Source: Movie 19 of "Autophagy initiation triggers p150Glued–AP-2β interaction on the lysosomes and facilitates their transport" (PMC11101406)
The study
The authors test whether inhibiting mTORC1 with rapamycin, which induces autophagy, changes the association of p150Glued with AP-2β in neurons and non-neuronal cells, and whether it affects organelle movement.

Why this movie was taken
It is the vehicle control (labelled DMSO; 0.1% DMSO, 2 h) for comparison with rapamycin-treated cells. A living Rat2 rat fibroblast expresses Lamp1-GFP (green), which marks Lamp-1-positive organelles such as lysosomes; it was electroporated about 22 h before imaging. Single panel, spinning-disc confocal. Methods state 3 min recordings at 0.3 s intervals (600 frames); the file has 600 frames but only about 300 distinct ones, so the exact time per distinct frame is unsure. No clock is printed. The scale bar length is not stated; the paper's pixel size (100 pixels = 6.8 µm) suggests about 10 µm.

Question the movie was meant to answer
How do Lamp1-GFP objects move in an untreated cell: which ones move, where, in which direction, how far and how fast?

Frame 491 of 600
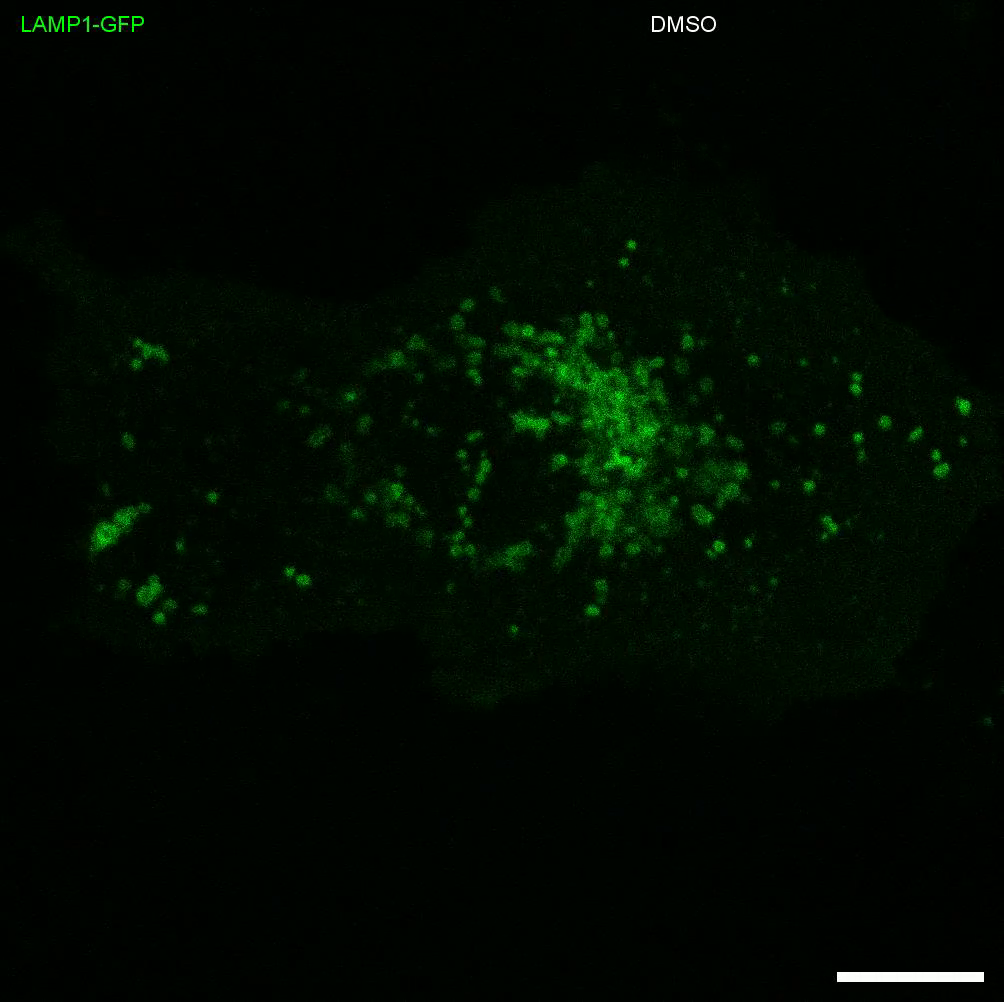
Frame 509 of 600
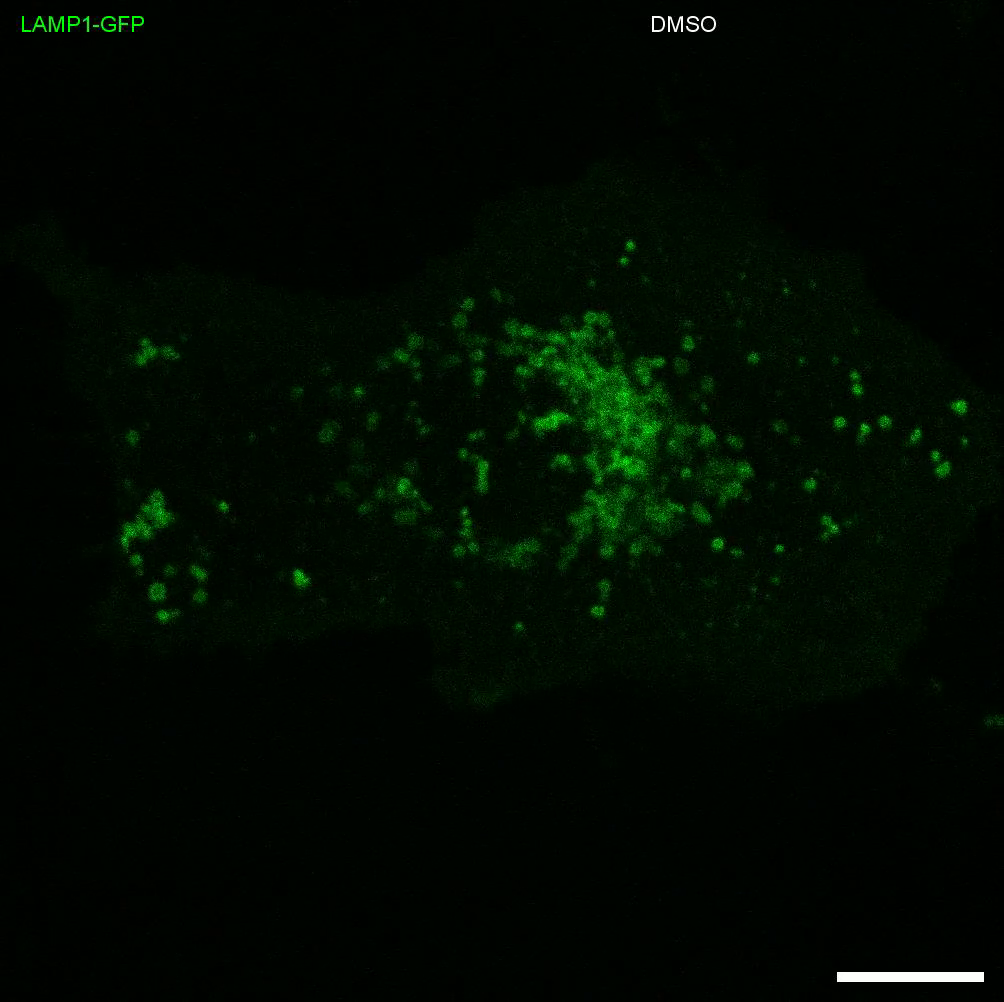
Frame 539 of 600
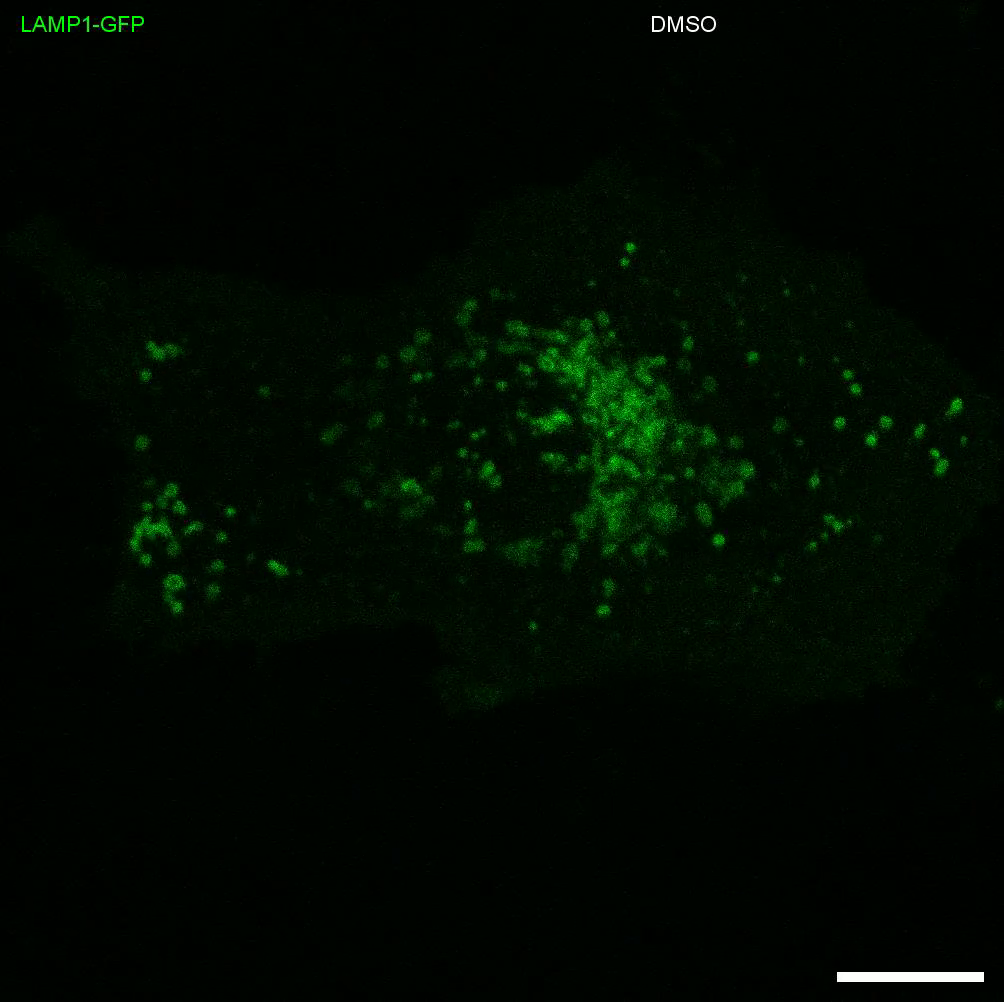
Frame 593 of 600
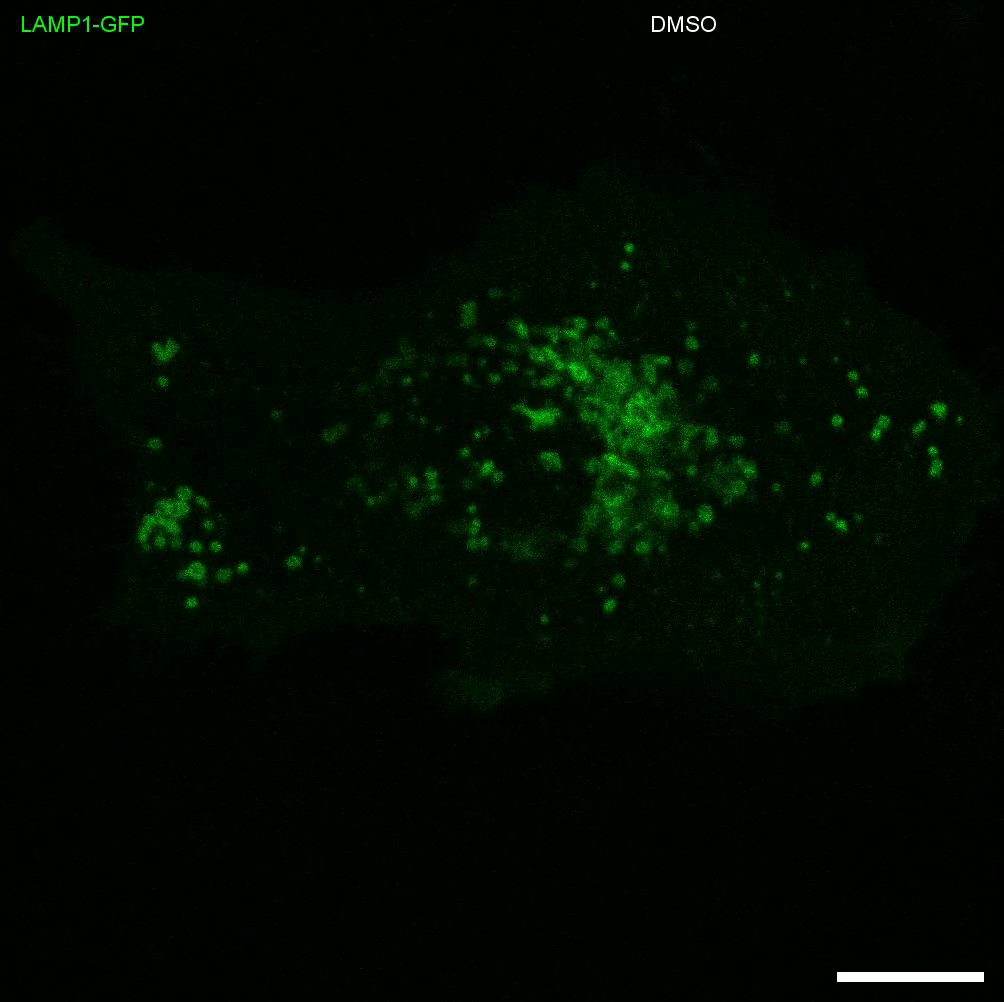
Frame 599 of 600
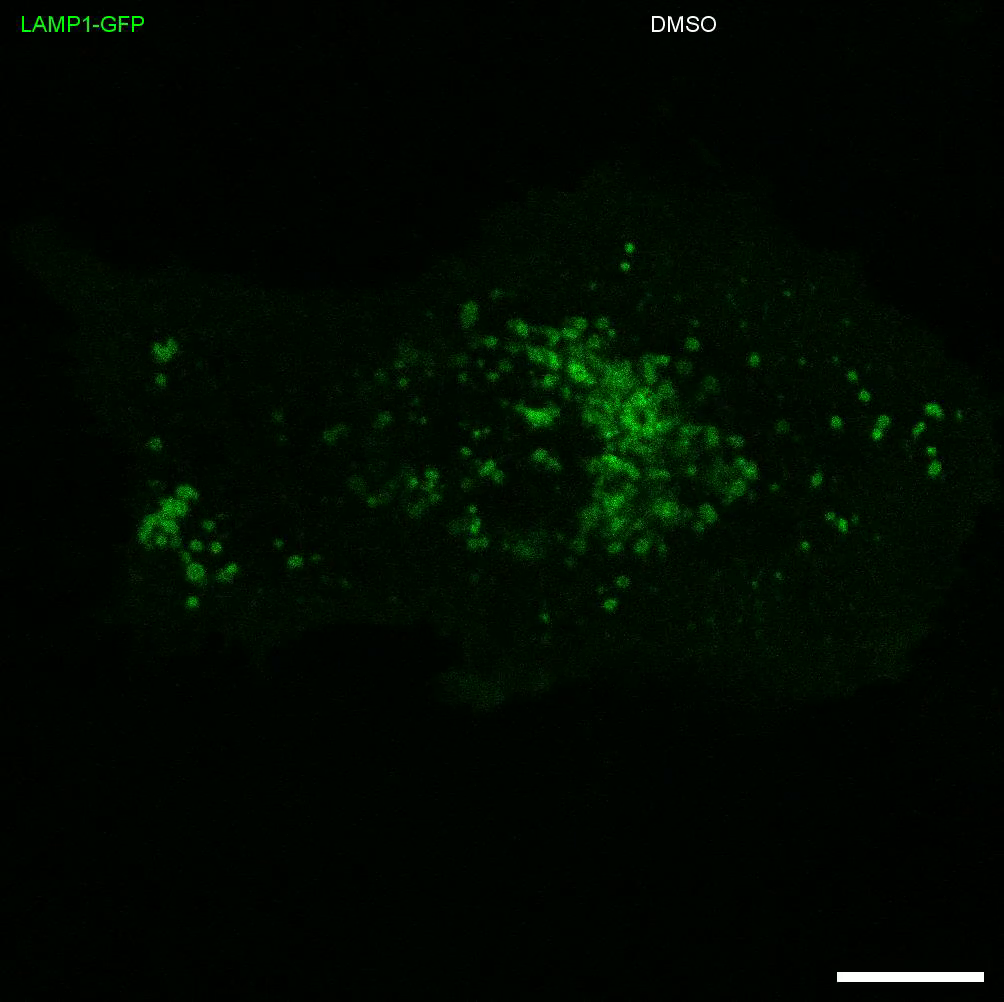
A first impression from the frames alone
Abrupt retraction carries lysosomes as a group and mimics dynein transport in a control cell. Seen: the margin draws in by several micrometres over seconds, nearby organelles shift the same way, the upper corner stays fixed as a tapering process, and the organelles continue to drift more slowly. Displacement falls with distance from the edge. Established: adhesion release can let tensed cytoplasm recoil. Inference: this is a fast elastic recoil followed by slower relaxation, with the lysosomes acting as markers of cytoplasmic deformation. For the experiment it matters because cell-body movement adds inward displacement unrelated to p150Glued or AP-2β.

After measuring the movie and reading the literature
A shrinking cell edge drags some lysosomes inward
In one untreated fibroblast, part of one edge suddenly pulled back by about 5 micrometres and 8 of 9 tracked lysosomes near it shifted inward at the same time; my own automatic tracker then scored 18 tracks there as heading to the cell centre and none as heading outward.

The tests that would settle the cause, adhesion imaging and acute dynein inhibition, cannot be run on this file, and the distance test the first reader proposed came out non-significant near the edge (n=16, p=0.22). What follows is one event in one cell.

A fibroblast holds itself stretched by attachments at its ends. Late in this control movie one end partly gives way. The middle of the left margin, almost still until frame 486, moves 70 px (4.8 µm) with a time constant of about 6 frames, near 2 s if each frame is 0.3 s, then creeps. The upper process holds. A lysosome cluster in the lower corner moves at nearly the same moment, 49 px, then drifts slowly. That corner had been yielding since about frame 350, so the event is not wholly sudden.

Of nine left-end tracks spanning the snap, eight moved inward, median 9.5 px; five of five earlier windows had medians near zero. Displacement declines across the cell, from 44 px at the cluster to about 5 around the nucleus and 0 at the far side. But objects at (125,437) and (150,510), behind the moving margin, shifted only 5-9 px, and one in the lower region did not move inward. The first reader's group motion and uniform elastic recoil are therefore too simple. Release of a tensed edge is the likeliest reading, untested; active contraction remains possible.

Does this imitate transport to the centre? In direction, yes, in my tracking: path at least 60 px gave 22 centre and 21 membrane before frame 480, and 18 and 0 of 22 tracks after; other settings agreed. Against this, with path at least 150 px only two late tracks remain, and subtracting neighbours' motion leaves an inward excess at the loosest cut (p 0.045), so not all of it is shared motion. By net length, no late left-end track reaches 6.8 µm. The event matters to the paper only if 'movement length' means path length, which Fig. 7D suggests but does not prove. The rapamycin effect on speed was not tested and is not challenged.

None of five other movies showed an abrupt retraction, four of them checked coarsely; direction counts in the rapamycin cell were mixed. Fig. 7, the text and the supplement, as searched, do not mention it. Abrupt, seemingly passive fibroblast retraction is known (PMC10881163). What is added is a measured lysosome shift in one case. Two probably closer papers could not be opened.

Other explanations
1. Dynein-driven inward transport of many lysosomes at once. For: inward direction, and residual inward excess after neighbour subtraction at the 40 px cut (p 0.045). Against: onset within about 3 frames of the edge snap and the same fast-slow course. The deciding test, acute dynein inhibition, cannot be run here. 0.07 as main cause; single motor runs are surely superposed.
2. Active actomyosin contraction rather than passive release. For: slow creep from about frame 350. Against: 2 s collapse with a fixed neighbouring process, which suggests but does not show local release. Needs adhesion and myosin imaging. 0.25.
3. Stage drift, focus change or splice. Against: far side moves about 0-2 px, upper process fixed, sharpness index 0.17-0.18 throughout, no jump in geometry. 0.02. A local height change at the edge is not excluded.
4. Light or expression stress as trigger. For: mean signal falls about 22% here and the rapamycin cell also loses area. No unexposed control. Cannot tell; it concerns the trigger, not the motion.

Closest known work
Nearest opened: PMC10881163 (keyword passages). It says fibroblasts show irregular, abrupt retractions of a narrow trailing edge and that tail retraction often appears to happen rather passively through release of adhesions. Same: the event. Left as new: measured lysosome shift during one such event and its effect on a direction rule.
PMC13015778 (opened, keyword passages): bulk cytoplasmic flow may drive directional organelle movement and must be told apart from active microtubule movement. Same: non-stepping motion. Differs: a hypothesis centred on neurons.
PMC2242744 (cytoplasmic force gradient in migrating adhesive cells) and PMC5685780 (cytoplasmic flow and mixing due to deformation of motile cells): known from the reference list of PMC13015778; could not be opened. By title likely the nearest, and they may already contain the main point.
PMC8730821 (abstract opening only): moving cell boundaries transmit viscous stress to the nucleus. Same principle, other organelle.
PMC6316806 (abstract opening only): lysosome tracking after electric pulses; retraction not mentioned in the part seen.

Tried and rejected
Duplicate or spliced frames: none found. Whole-field drift: rejected. Displacement falling with distance from the local edge: not significant, n=16. Passing a strict 6.8 µm net-displacement filter: 0 left-end tracks in the last 120 frames do. The same snap in movie 20: not seen. Template tracking of some seeds failed (K merged with B, J ambiguous), so the cluster flank was used for kinetics. Not run: the authors' own TrackMate settings, per-cell speed with and without the event, any inhibitor or adhesion test.

